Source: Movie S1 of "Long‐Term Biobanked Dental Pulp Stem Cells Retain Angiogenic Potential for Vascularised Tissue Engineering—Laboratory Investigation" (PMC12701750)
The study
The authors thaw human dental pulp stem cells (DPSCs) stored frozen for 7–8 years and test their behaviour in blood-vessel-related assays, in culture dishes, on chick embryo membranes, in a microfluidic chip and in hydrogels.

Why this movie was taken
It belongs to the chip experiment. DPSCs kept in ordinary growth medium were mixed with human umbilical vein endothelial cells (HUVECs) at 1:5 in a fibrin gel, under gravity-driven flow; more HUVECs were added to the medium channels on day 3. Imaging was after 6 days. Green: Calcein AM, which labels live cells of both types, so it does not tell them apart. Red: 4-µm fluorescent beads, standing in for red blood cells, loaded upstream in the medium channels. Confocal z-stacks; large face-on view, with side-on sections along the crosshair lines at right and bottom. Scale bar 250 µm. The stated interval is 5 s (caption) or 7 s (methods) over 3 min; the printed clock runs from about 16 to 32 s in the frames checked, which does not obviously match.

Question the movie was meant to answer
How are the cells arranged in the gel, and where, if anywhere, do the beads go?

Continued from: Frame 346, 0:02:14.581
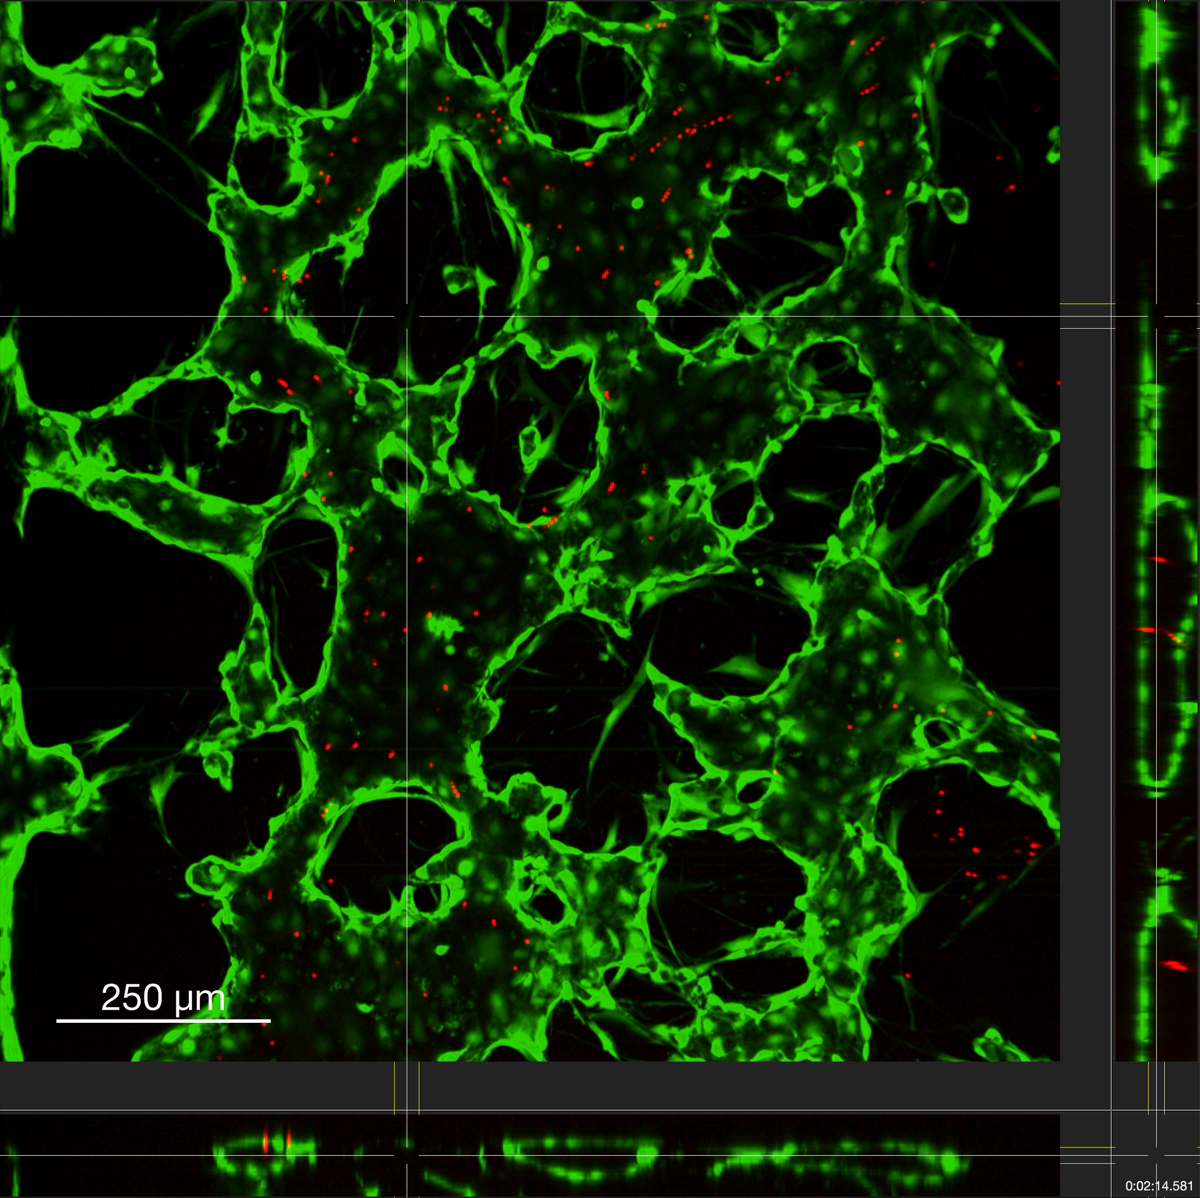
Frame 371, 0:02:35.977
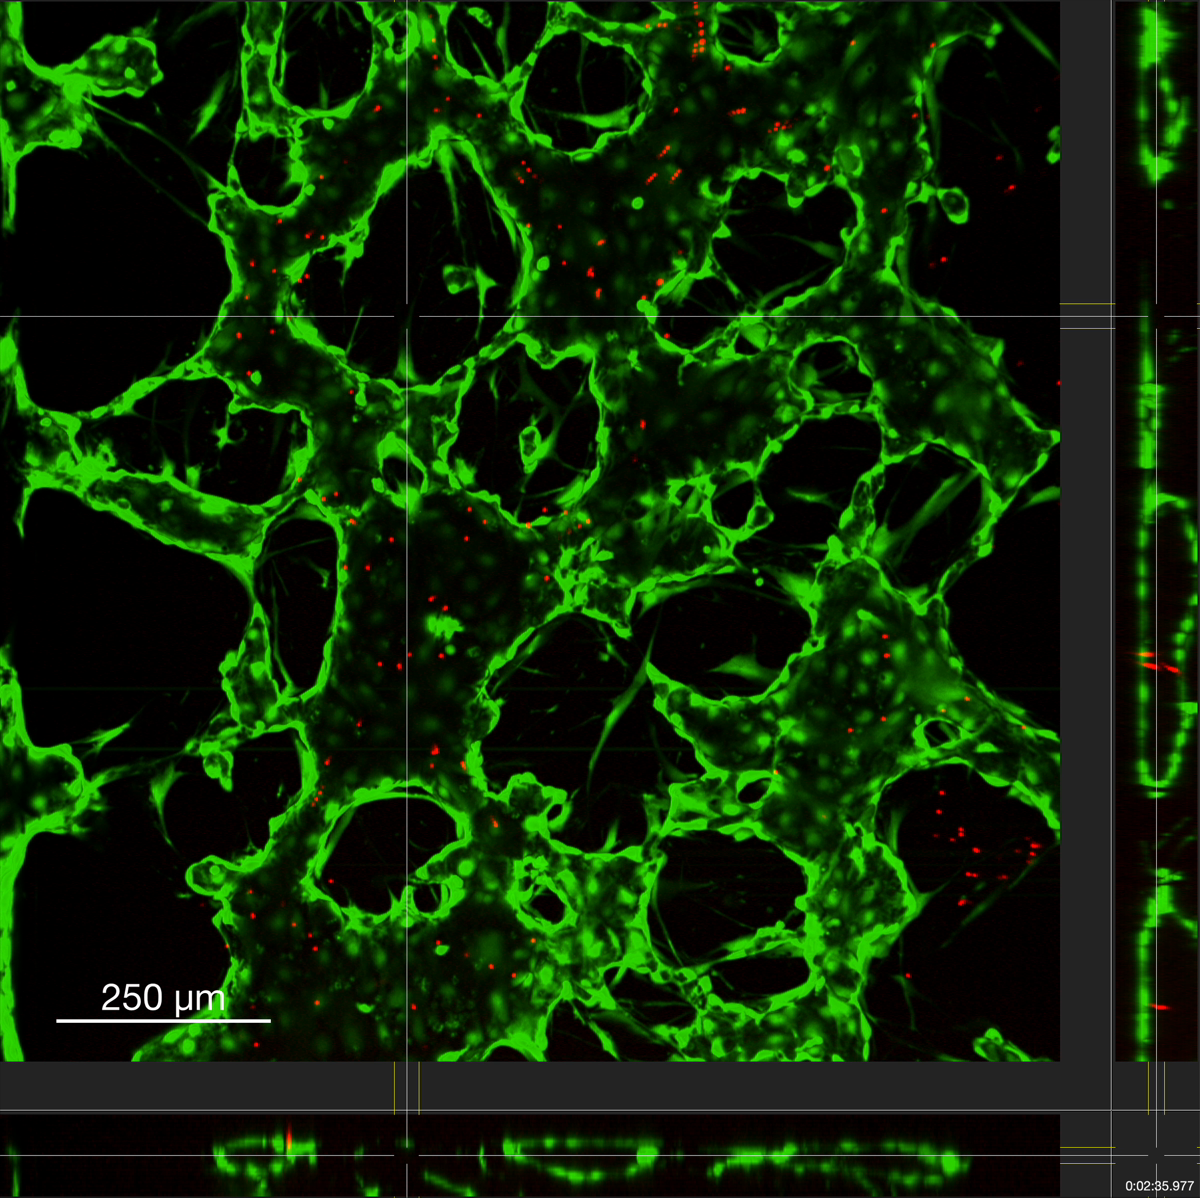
Flow is passing successive beads through both routes around the middle gel island. In the right-hand passage, one bead can probably be followed through three stacks at about 14–18 µm/s, and it nearly reaches a spot another bead occupied about 11 s earlier. My 8–10 µm/s there was therefore not an upper limit; depth and changing lumen width could both matter. A long dotted row now also lies in the opening between the two upper gel islands, so the wide vessel probably has a second inlet besides its upper-right feeder.

A few beads stay put beneath the middle island. In the left branch, the horizontal section shows one holding its place near the wall while its neighbour leaves, consistent with attachment to endothelium beside a moving stream. In the lowest lumens, most positions have changed with little rise in number, so throughput continues. The lower-right cluster keeps its core and gains perhaps one bead farther from the vessel above, so slow exchange there remains possible.

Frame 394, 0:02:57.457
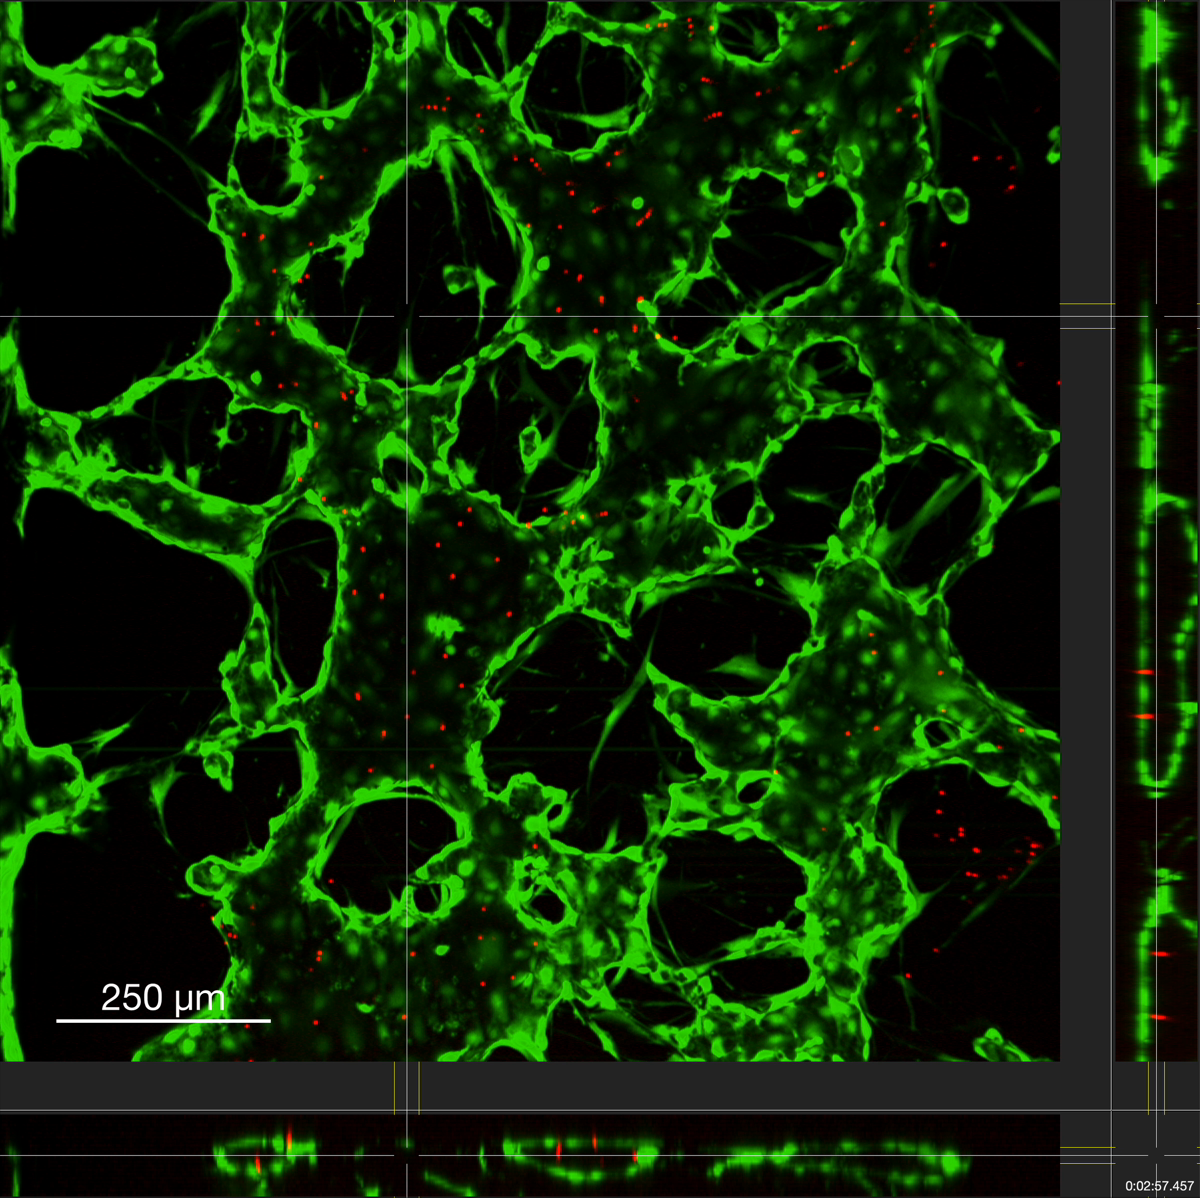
More beads are entering the right-hand passage while those in the lower left passage move on downstream. The wide upper vessel holds a similar number of beads to before, but more now lie at the entrance to the right-hand route, where the horizontal section cuts three at different depths and cut none 21 s ago. The left passage beside the lower gel island has largely emptied, and the lumens beyond it have gained a few beads, so it has cleared rather than plugged. In the right-hand passage, a bead pair can probably be followed at about 10–12 µm/s toward the middle island's lower wall.

At the tip of the island beside the right-hand fork, one bead has barely moved for 21 s, creeping at about half a micrometre per second, and another now overlaps the wall. Flow dividing there probably leaves slow fluid where beads can touch endothelium.

The lower-right cluster keeps its core, but its outermost bead has gone and one now lies farther out, perhaps the same bead. The upper-right space has gained beads. Both fit slow exchange outside the labelled walls.

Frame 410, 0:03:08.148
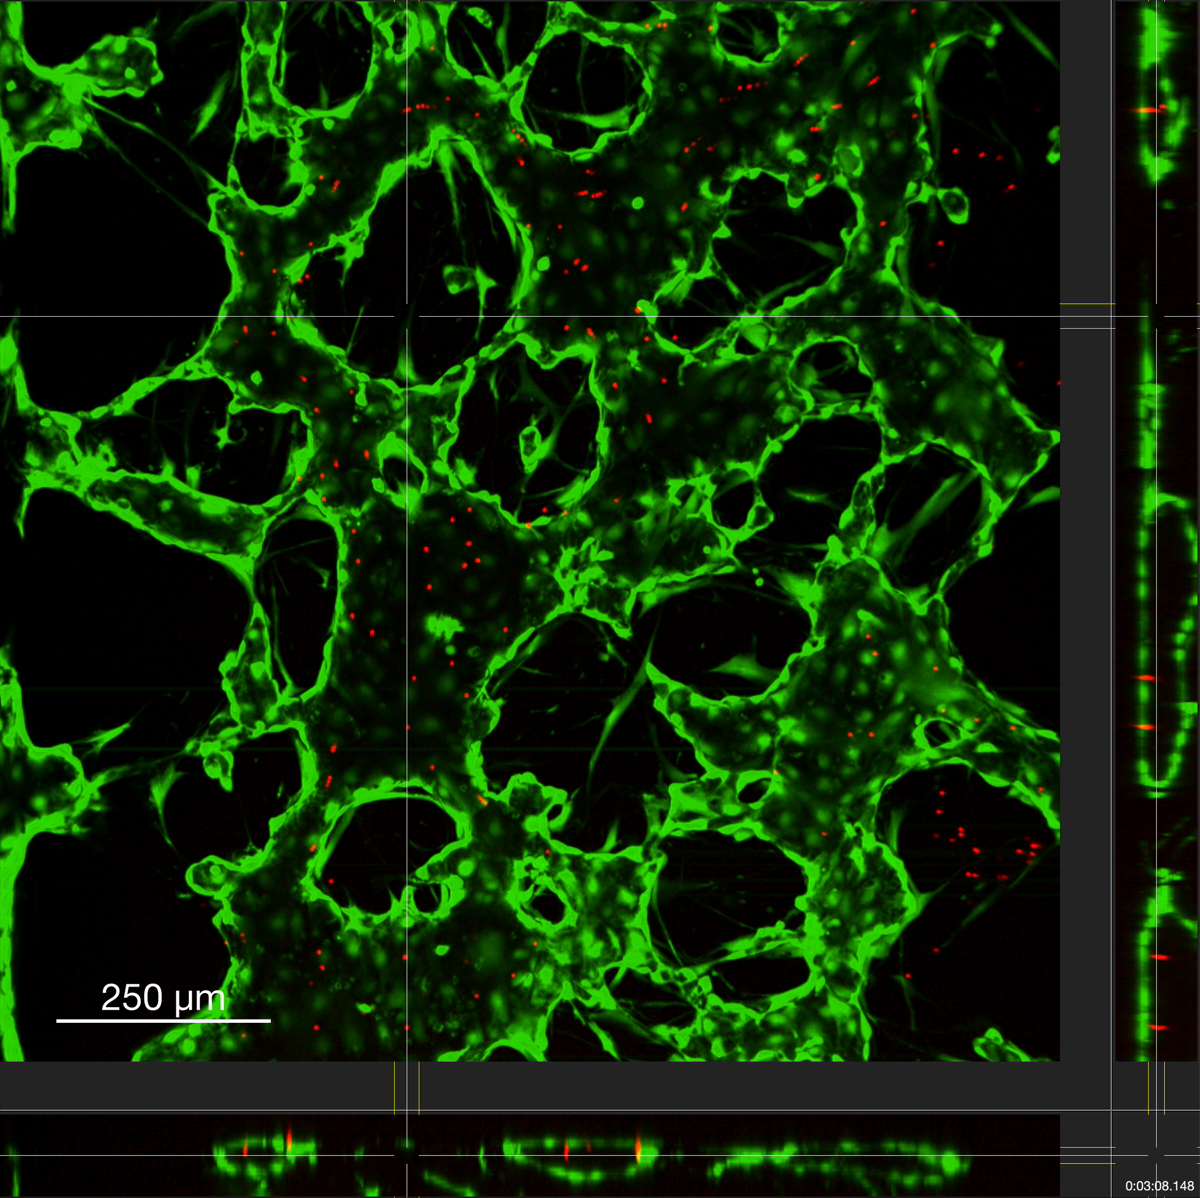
Beads that had gathered at the entrance beside the middle island are now moving down the right-hand passage, and the lower fork is carrying beads again. The left passage beside the lower gel island, empty 11 s ago, holds short bead rows, and another bead lies at the mouth of the right passage. Both branches therefore stay open, and their gaps reflect uneven supply. In the right-hand passage, likely matches make about 6–8 µm/s. Dotted rows also cross the lumen above the large upper island toward the left branch, and the vertical section now cuts a bead there. Their dot spacing implies nearly 40 µm/s, so the rows in successive stacks are probably different beads.

At the fork tip, the bead overlapping the wall has left its spot while its neighbour remains, so wall contact can be brief. Several left-branch beads and one beneath the middle island still hold their places.

Flow fades distally: two sectioned beads in the lowest lumens probably moved only about 1 µm/s or less. The lower-right cluster's core is unchanged.

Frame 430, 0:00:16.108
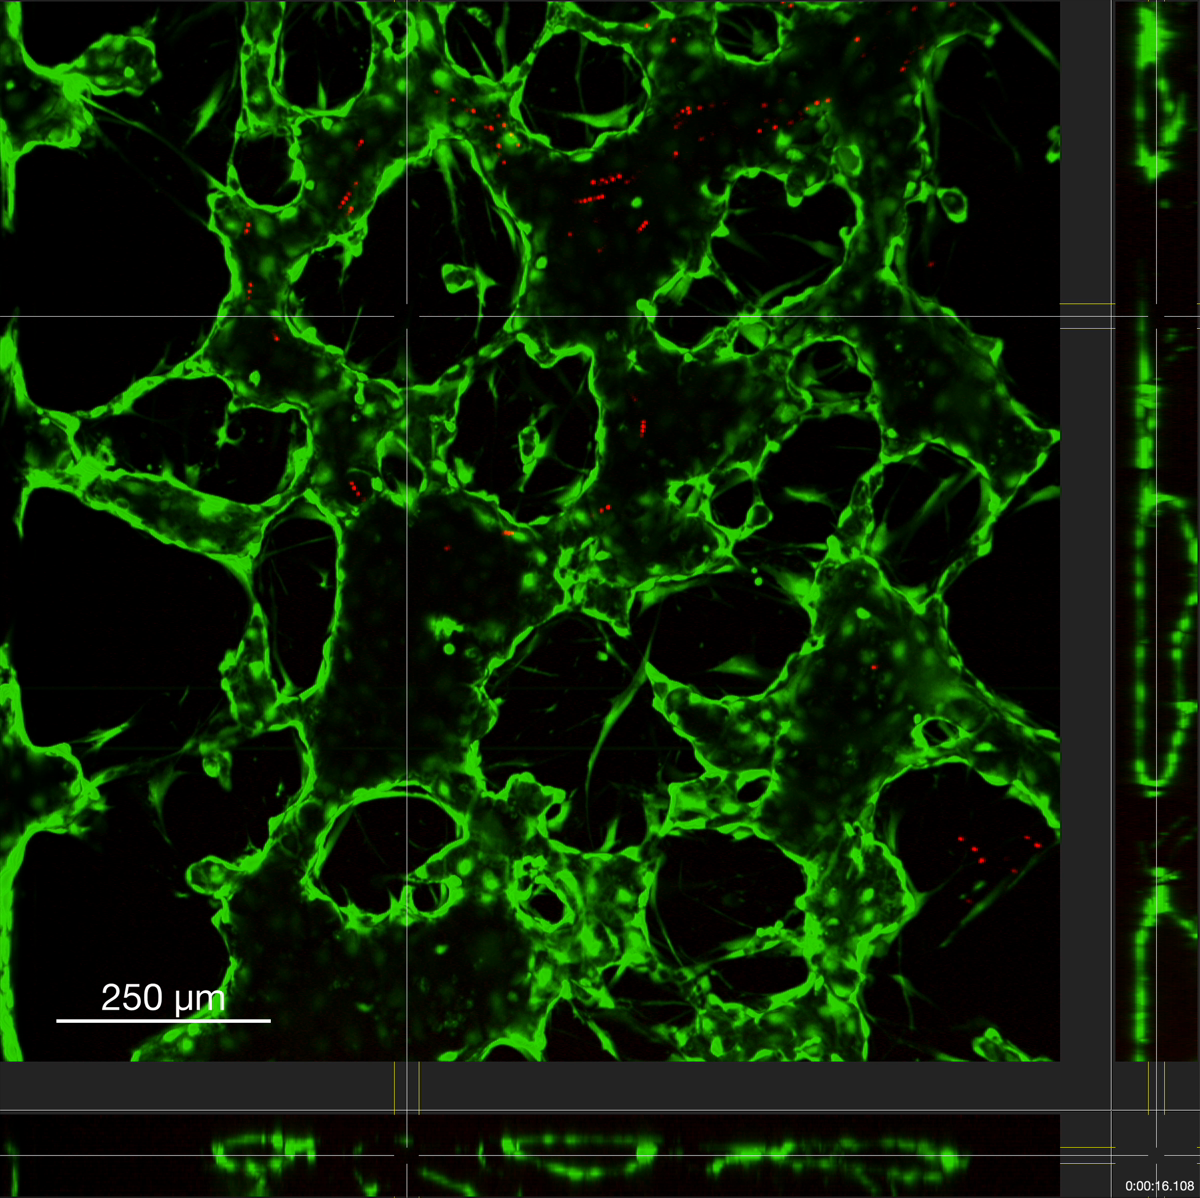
The clock has restarted again, so the emptier lower lumens show the network filling, not washout. Beads lay at the entrance of the passage right of the middle gel island from the first stack, and by about 5 s one was midway down it while the broad central-left vessel was still empty. Likely matches then travel down that passage at about 27 µm/s, twice over nearly the same path, and at roughly 19 µm/s as they round the island's lower corner. Beads move leftward beneath the island into the broad vessel at about 10 µm/s. The 6–18 µm/s I gave this route was therefore not its upper limit, with slowing expected where the lumen widens.

Compared with 3:08, the lower-right space holds fewer than half as many beads, about 7 against 18, and the upper-right space just one. Several lower-right beads keep the same places at both times, so inflow and lodging coexist there. The vessel walls match in outline at both times, so this gain needs no visible rupture.

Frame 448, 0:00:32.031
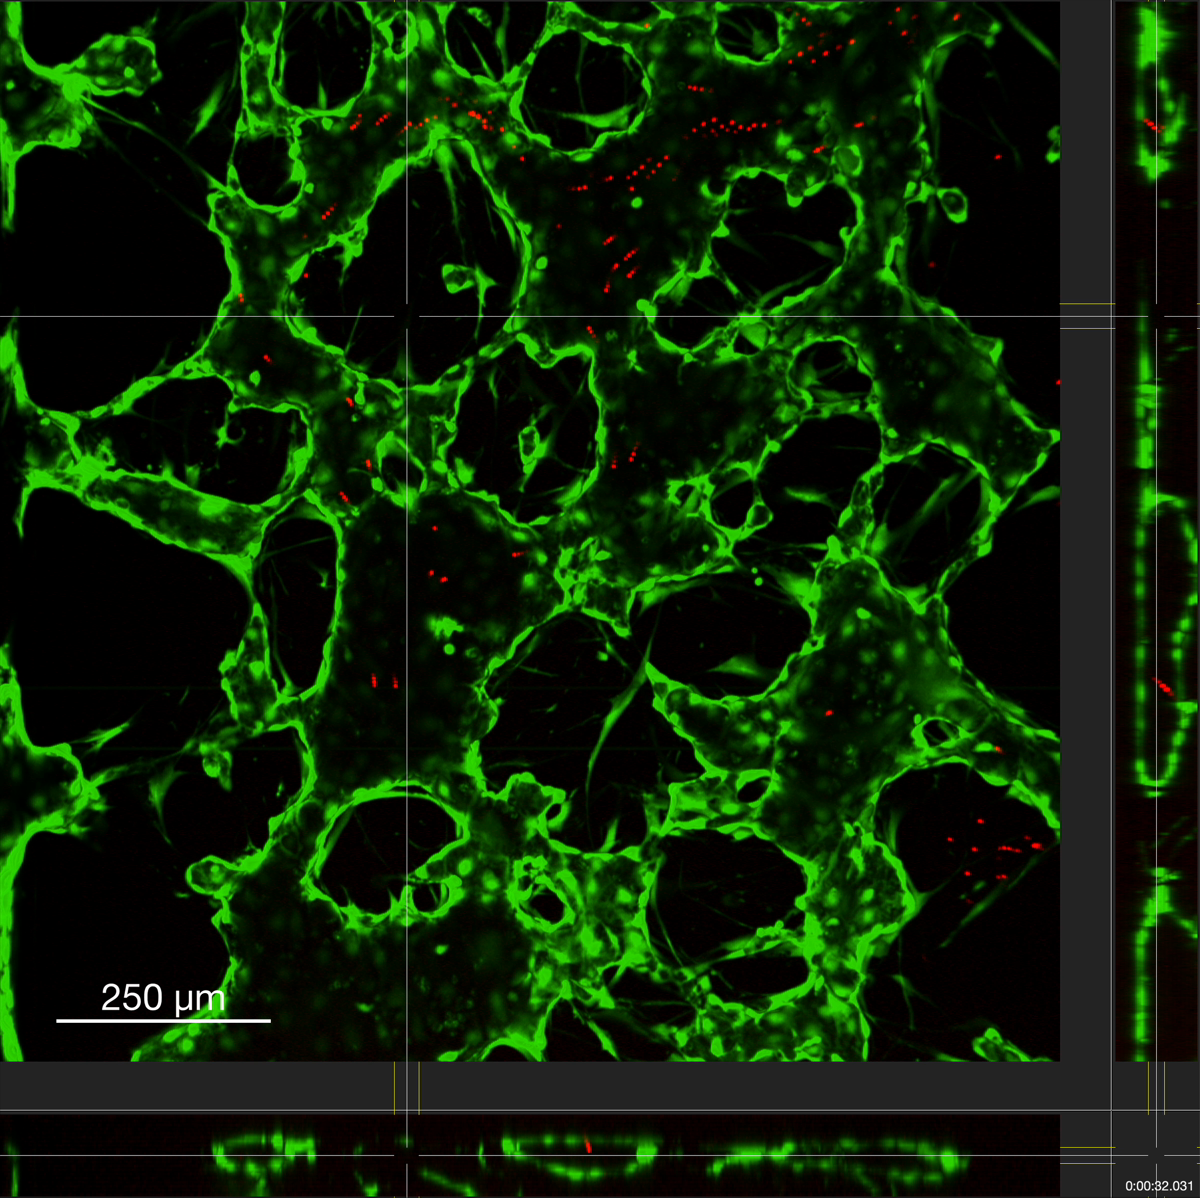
Beads carried by the network show that flow speed differs across a single lumen, as expected when fluid drags against the endothelial wall. In the left branch, one bead can probably be followed through three stacks at a steady 17–19 µm/s, while a neighbour slows from about 14 to 9 µm/s beside the small gel pillar. In the broad central-left vessel, a leading pair descends at up to about 17 µm/s, but three beads entering from beneath the middle island drift toward the midline at only 4–8 µm/s. Side sections cut beads inside both this vessel and the entrance to the right-hand passage.

In the broad lower-right vessel, a single bead descends at about 4–5 µm/s, while a new one enters from the right edge of the view at about 14 µm/s. Flow there therefore weakens with distance from its own inlet, as expected if the far end has few open outlets.

The lower-right space gains a few beads while at least two stay put, again fitting inflow with retention. This replays an interval already covered, so it is not independent evidence.

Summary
The living cells have built a network of wide, hollow, branching vessels in fibrin, and many of these act as conduits for flow probably driven by the gravity head. Beads come mainly from the upper-right feeder and divide around the large upper and middle gel islands. By about 5–16 s they pass through both routes and begin entering the broad central-left vessel. They approach the lower island by 37 s and reach the lowest lumens at about 48 s. A sparser stream enters the lower-right vessel from the right edge and nearly stops inside it. Flow is fastest in the wide upper vessel and its feeder, mostly 30–55 µm/s from the dot spacing of bead rows. It is about 10–25 µm/s in the two routes below, 6–10 µm/s in the middle of the broad vessel and about 2 µm/s beside its wall. Speeds seem to fall by about a quarter or more over the recording. From about 1:10, the lower passages fill and empty in pulses without plugging. Beads also accumulate: by the end about 28 hold fixed positions within the labelled vessels and about 26 outside them.

One recording of about 3 min, 36 stacks about 5.4 s apart, is replayed, so repeats add no independent evidence. The walls stay within about 1 µm laterally.

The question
The movie answers this partly. It is clear on architecture and bead route: side sections show closed wall rings at 0:16, and beads inside them at 0:32, 0:37, 2:14 and 2:25. Bead traces in the section tilt consistently downward, and beads lie well past the lower island at 2:14 and 2:25. Perfusion is incomplete, at least at the depths shown: the rightmost ring in the horizontal section, the right-central lumens and a left side branch never carry a bead.

It does not show which cells are DPSCs. Thin spindle-shaped cells cross the gel islands and could be DPSCs, but calcein labels both types. Without a comparison, the movie cannot show that DPSCs built or stabilised the vessels. Beads outside labelled walls leave complete containment unproven.

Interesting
First, beads in the lower-right space rise from about 7 at 0:16 to about 17 by 1:20, then hardly change. They come in from the right, slow and stop. Once stopped they move less than 1 µm in over a minute and a half, far less than free diffusion allows, so they are lodged, not floating in a stagnant pocket. A leak into a gap in the gel or a poorly labelled lumen could admit them. The gain and the lodging are fairly certain, the path is not. Perfusing fluorescent dextran, staining CD31 and VE-cadherin, and sectioning that site would separate the explanations.

Second, calcein signal across vessel floors or roofs rises through the recording and drops at each replay; compare 0:16 with 2:25. The side sections explain most of it: the whole network shifts by about 5 µm in depth, fast at first and then levelling off, while roof and floor keep the same separation. This is focus drift, not lumens flattening. The total signal in the section rises only about 8%, so continued dye loading can be at most a minor part.

Third, beads are retained one by one in the labelled vessels, notably beneath the middle island, at island walls and in the left branch. Slow flow where streams divide probably brings them to the endothelium, but sticky patches are possible. I am fairly sure of the retention. Flow reversal, coated beads, and adhesion-molecule staining could distinguish these.

